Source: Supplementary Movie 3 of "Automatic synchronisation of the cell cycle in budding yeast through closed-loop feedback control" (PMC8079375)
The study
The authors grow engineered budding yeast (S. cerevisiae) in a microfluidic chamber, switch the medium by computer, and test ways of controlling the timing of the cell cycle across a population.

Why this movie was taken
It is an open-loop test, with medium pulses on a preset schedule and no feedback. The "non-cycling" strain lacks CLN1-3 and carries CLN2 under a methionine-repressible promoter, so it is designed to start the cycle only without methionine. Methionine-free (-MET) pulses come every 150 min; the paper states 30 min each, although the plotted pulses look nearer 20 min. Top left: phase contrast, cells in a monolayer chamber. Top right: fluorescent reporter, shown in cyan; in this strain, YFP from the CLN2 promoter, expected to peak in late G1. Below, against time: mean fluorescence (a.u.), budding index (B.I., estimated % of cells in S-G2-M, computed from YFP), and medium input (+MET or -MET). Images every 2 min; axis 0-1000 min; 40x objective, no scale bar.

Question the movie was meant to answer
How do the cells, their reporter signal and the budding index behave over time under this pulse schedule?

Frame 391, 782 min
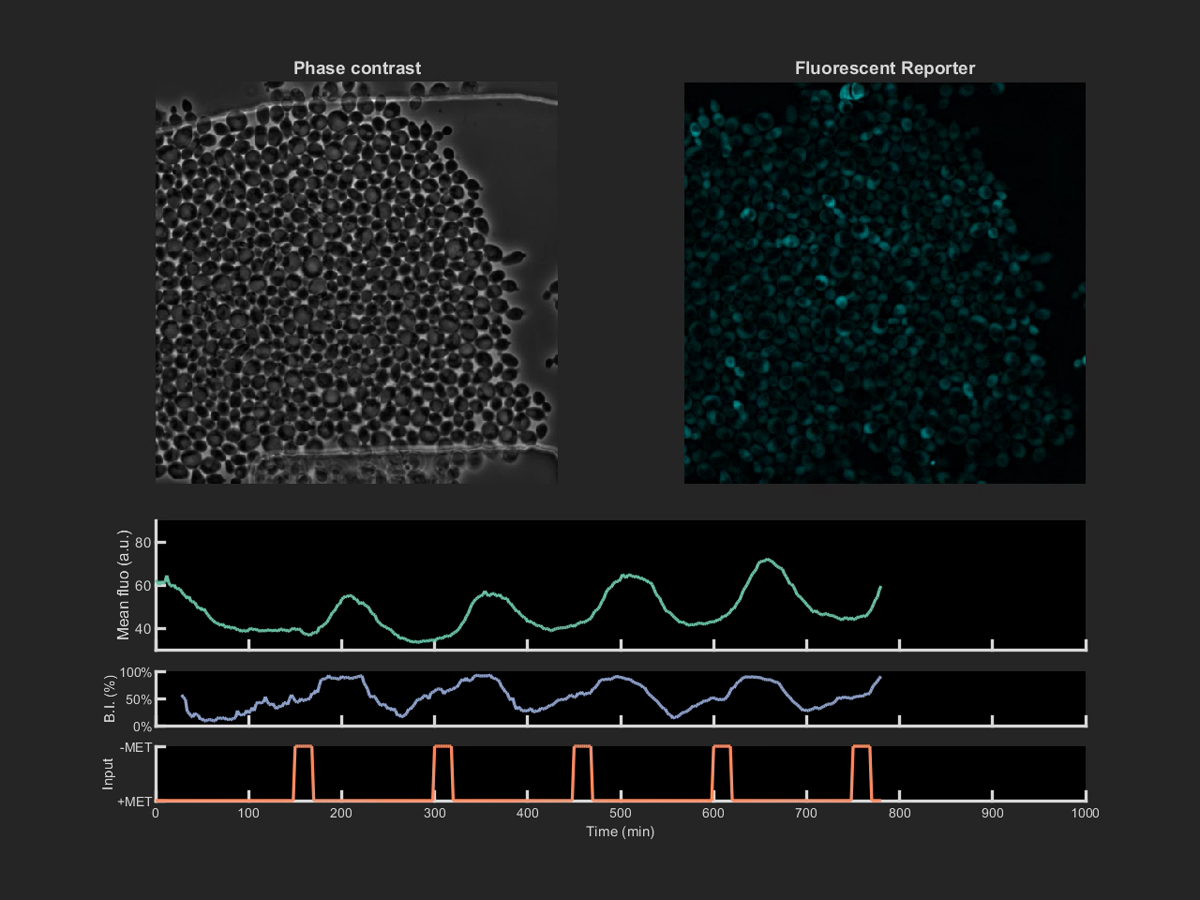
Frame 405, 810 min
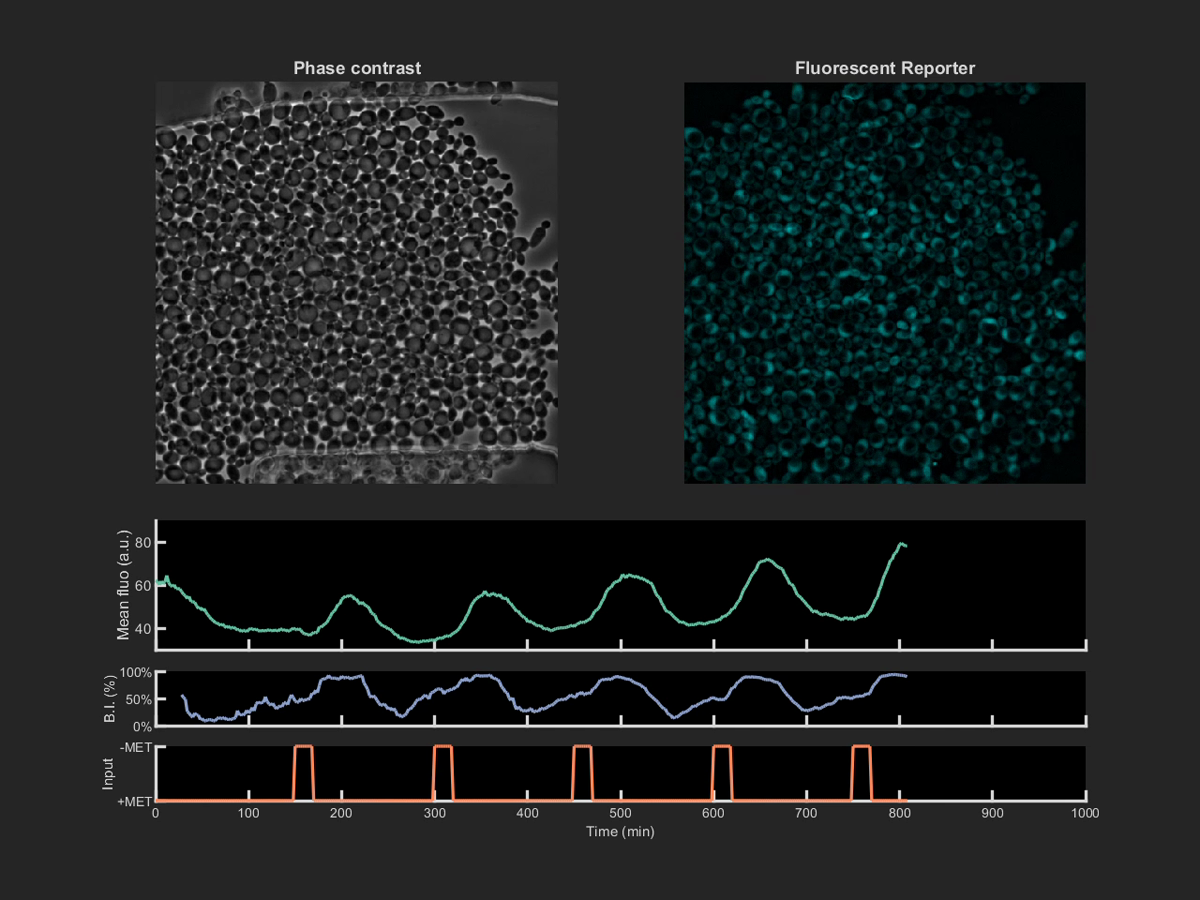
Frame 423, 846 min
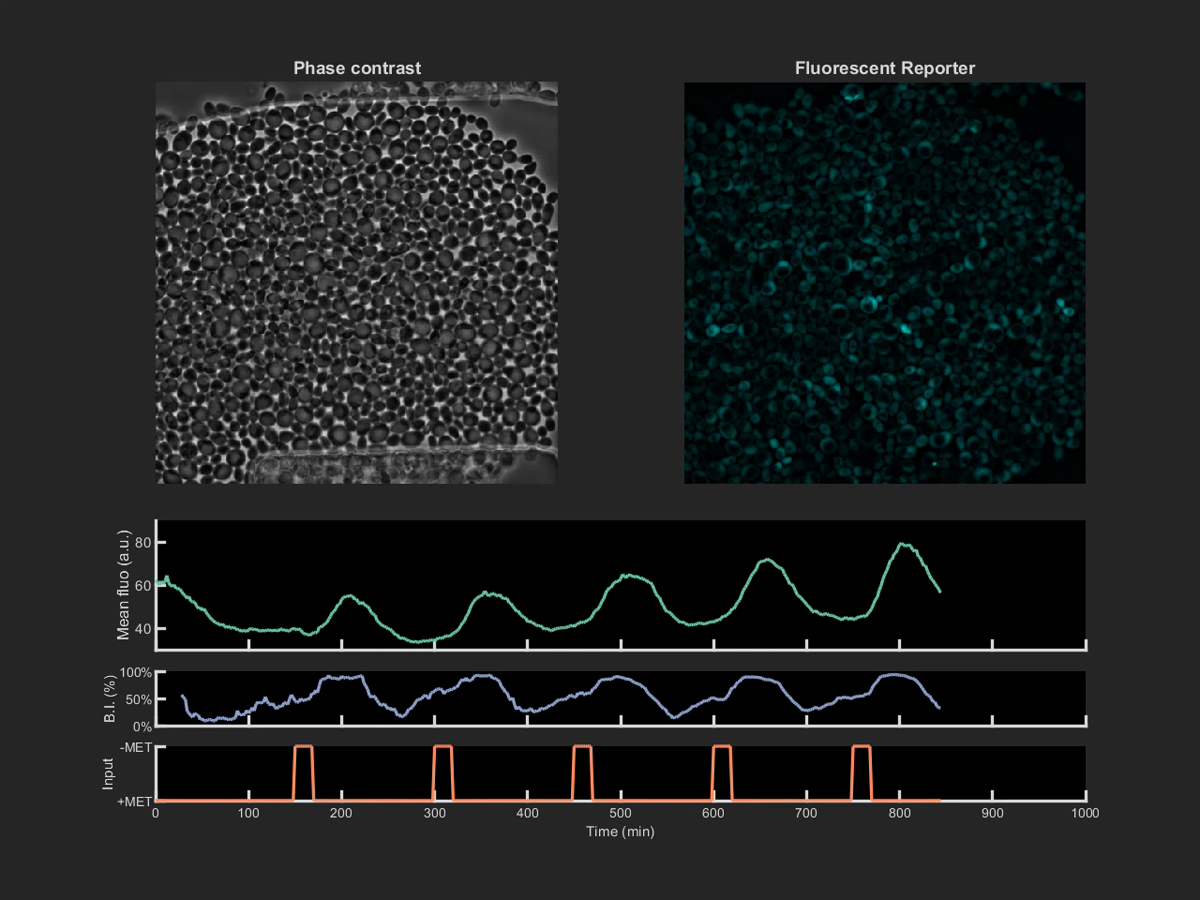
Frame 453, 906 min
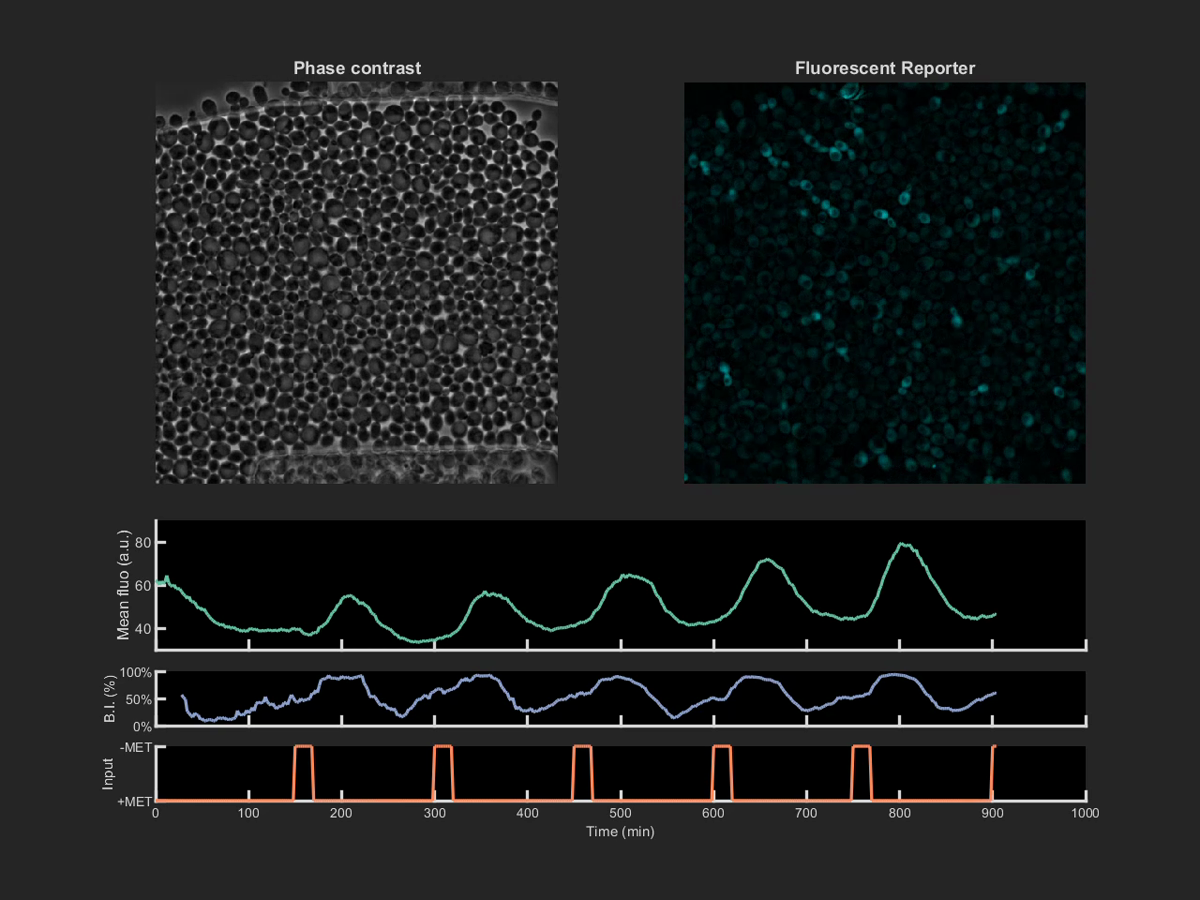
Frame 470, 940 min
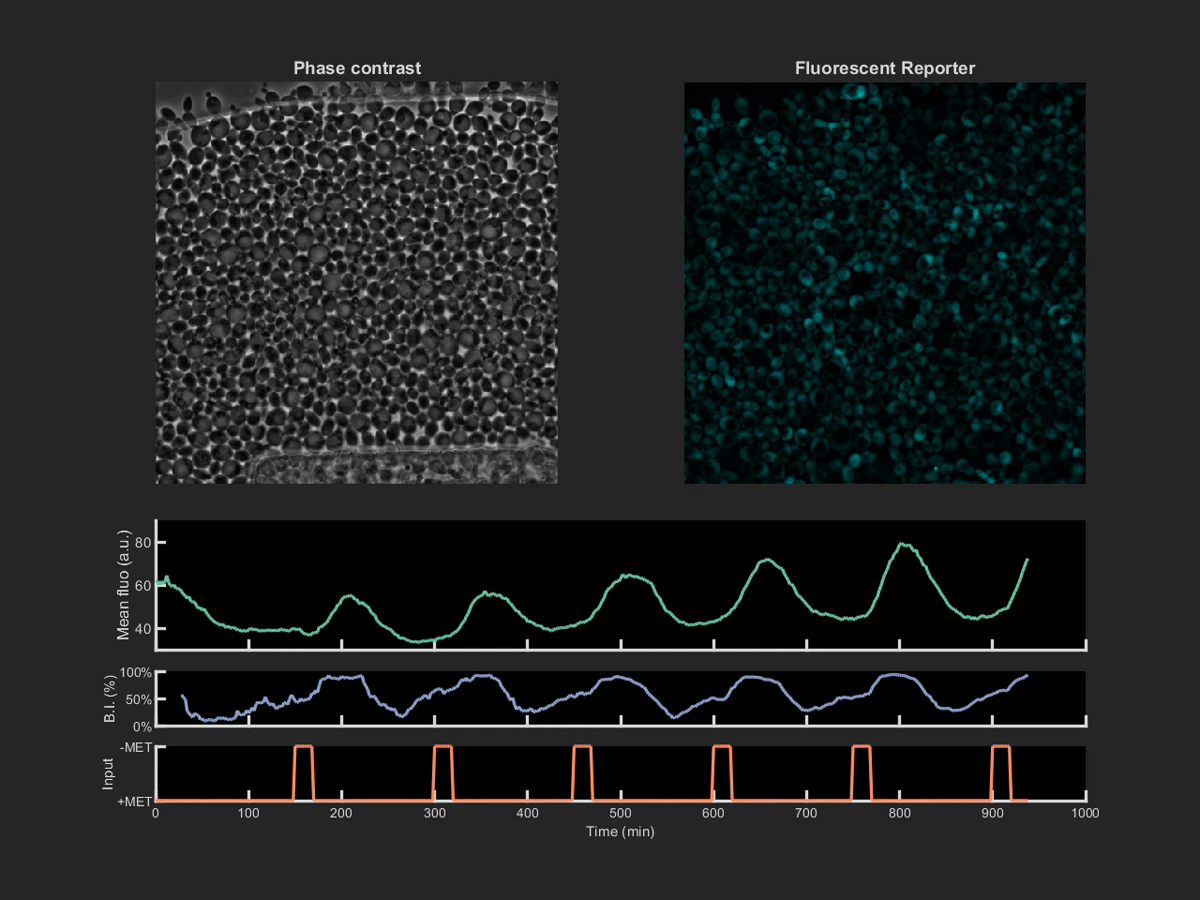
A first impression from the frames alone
Trough-phase escapees form short chains, in a similar neighbourhood before two successive pulses. At 741-770 min a short chain of neighbouring cells in the upper interior is bright while the sheet is dim, too early for the fifth pulse to explain its onset. At 884-914 min another string lights up in a similar region, first seen before the sixth pulse. Chains rather than random scatter suggest related cells sharing size, phase or CLN2 leak, or a local pocket of low methionine. A mutant or epigenetically altered clone cycling freely in methionine is also possible. Cells flow through the sheet, so the two chains have not been shown to be the same lineage.

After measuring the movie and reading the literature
A few yeast cells start dividing off schedule
In a yeast sheet meant to start dividing only when methionine is briefly removed, a few percent of cells light up while methionine is present, and 3 of 26 followed bright cells did so strongly before two successive signals; this fits, but does not prove, the known leakiness of the genetic switch, and the apparent chains are largely touching cells.

This yeast strain should pass Start only when methionine is removed, yet some cells switch on the CLN2-promoter reporter while methionine is present. That part is seen. Scattered cells brighten in a dim sheet at 720-764 and 866-906 min. In the 3 cells I traced singly the signal rises before the pulse at 750 min and again before the pulse at 900 (3 of 3 each time), whereas ordinary cells rise from about 770. Bright cells make up about 4-10% in each later trough measured.

The chain part is weak. Against random relabelling of detected cells, bright cells at 748 min are clustered only at touching distance, as a mother and bud would be. Before pulse 6 the excess reaches 20-30 px, two to three cells, but not in the same bins in each frame. The upper interior is not favoured before pulse 5 (p=0.70) and is at 892 min (p=0.005) but not at 878 (p=0.25), in a box drawn after looking. Sheets in other conditions, including the methionine-free movie, also show clustering, so grouping is not special to escape.

Are the two chains the same cells? Mostly not shown. Phase-contrast tracking carries 2 of 5 upper-interior string members, and one distant cell, to cells that are strongly bright again, after dimming in between. Three of the 8 brightest cells repeat against 2 of 387 others, but that cut was chosen afterwards; other cuts give p from 0.003 to 0.31, and 22 of 26 bright cells are outside the top tenth before the next pulse.

Leak from the methionine-repressed promoter is the best explanation, at about 65%. It is not tested: Cln2 and local methionine were not measured, and no lineage was reconstructed. Against a tidy version of it, the escapees as a group are brighter, not darker, than others at the sheet's peak, and the paper dates escape in methionine to hours later than these troughs. A local pocket is disfavoured before pulse 5 but not excluded before pulse 6. A clone is disfavoured because most do not repeat.

The source paper already reports slow replication in methionine and suggests leakiness, and plots it in Supplementary Fig. 1a-b; Movie 4 and Fig. 3 show the reporter returning in methionine. Earlier work describes families missing pulses and mothers escaping slow pulses. What remains new is repeated early firing of three tracked cells, over one interval.

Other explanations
(a) Heritable or epigenetically altered clone, about 10%. For: 3 cells repeat; excess to 20-30 px before pulse 6. Against: 3 of 5 string members do not repeat; 22 of 26 overall do not; repeats are about 130 min apart, longer than the 75 min cycle the paper assumes. Two of the three were not seen firing early before pulse 4, but tracking there is uncertain. No test of heredity was possible.
(b) Local low-methionine pocket, about 10%. For: upper-interior enrichment at 892 and 904 min, and clustering to 20-30 px before pulse 6; not excluded for that trough. Against: before pulse 5 no regional enrichment and no excess beyond touching distance at 748 min; bright cells also at the free edge; cell 6 moved about 48 px before repeating. No dye map exists.
(c) Slow or pulse-skipping cells still responding to the previous pulse, about 12%. For: described for related strains; cells 4 and 6 are somewhat above the median at 705 min; cell 6's neighbourhood was bright during pulse 4. Against: the 3 traced signals rise anew by several-fold.
(d) Display, flicker, debris or tracking swap, about 3% for the bright cells themselves; a swap with a neighbour (value read within 7 px) remains possible for any single repeat. The fixed bright wall spot was excluded.

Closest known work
PMC8079375 (source; opened, read in part), the nearest: same strain, escape in methionine reported and attributed to leak. Left as new: only that individual cells in the pulsed experiment fire before two successive pulses (3 cells), and the distances over which trough-bright cells group.
PMC2194624 (opened, passages): cln1 cln2 cln3 MET3-CLN2 driven by methionine-free pulses; small daughters 'and their daughters' miss a pulse and catch up at the next, with a 78 min period. Same: families off schedule together. Differs: late cells rather than cells firing ahead of the pulse.
PMC4016136 (opened, passages): model of MET3-CLN2 pulses in cln3 cells; fast mothers bud more than once between slow pulses and many escape locking. Same: unlocked cells under slow pulses. Differs: that strain cycles by itself.
PMC13721752 (search result only, not opened): light-controlled Cln2.

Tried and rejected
Dense optical flow (a check gave no result; a check diverged in several frames) was replaced by template matching. Proximity of backtracked trough-6 bright cells to trough-5 bright cells is not convincing: within 20 px 0.35 against 0.28 (p=0.21), 0.40 against 0.28 (p=0.07), 0.41 against 0.29 (p=0.08) at 878, 892, 904 min; within 30 px p=0.046, 0.02, 0.06; against shifted patterns the 12 p values are 0.04-0.40, one below 0.05. Escapees as a group being dark at the sheet's peak was rejected. The group is slightly brighter before pulse 6 (36 against 29, p=0.01), an effect that could be neighbours or persistent brightness as well as re-firing. Tracking before 690 min was judged unreliable.

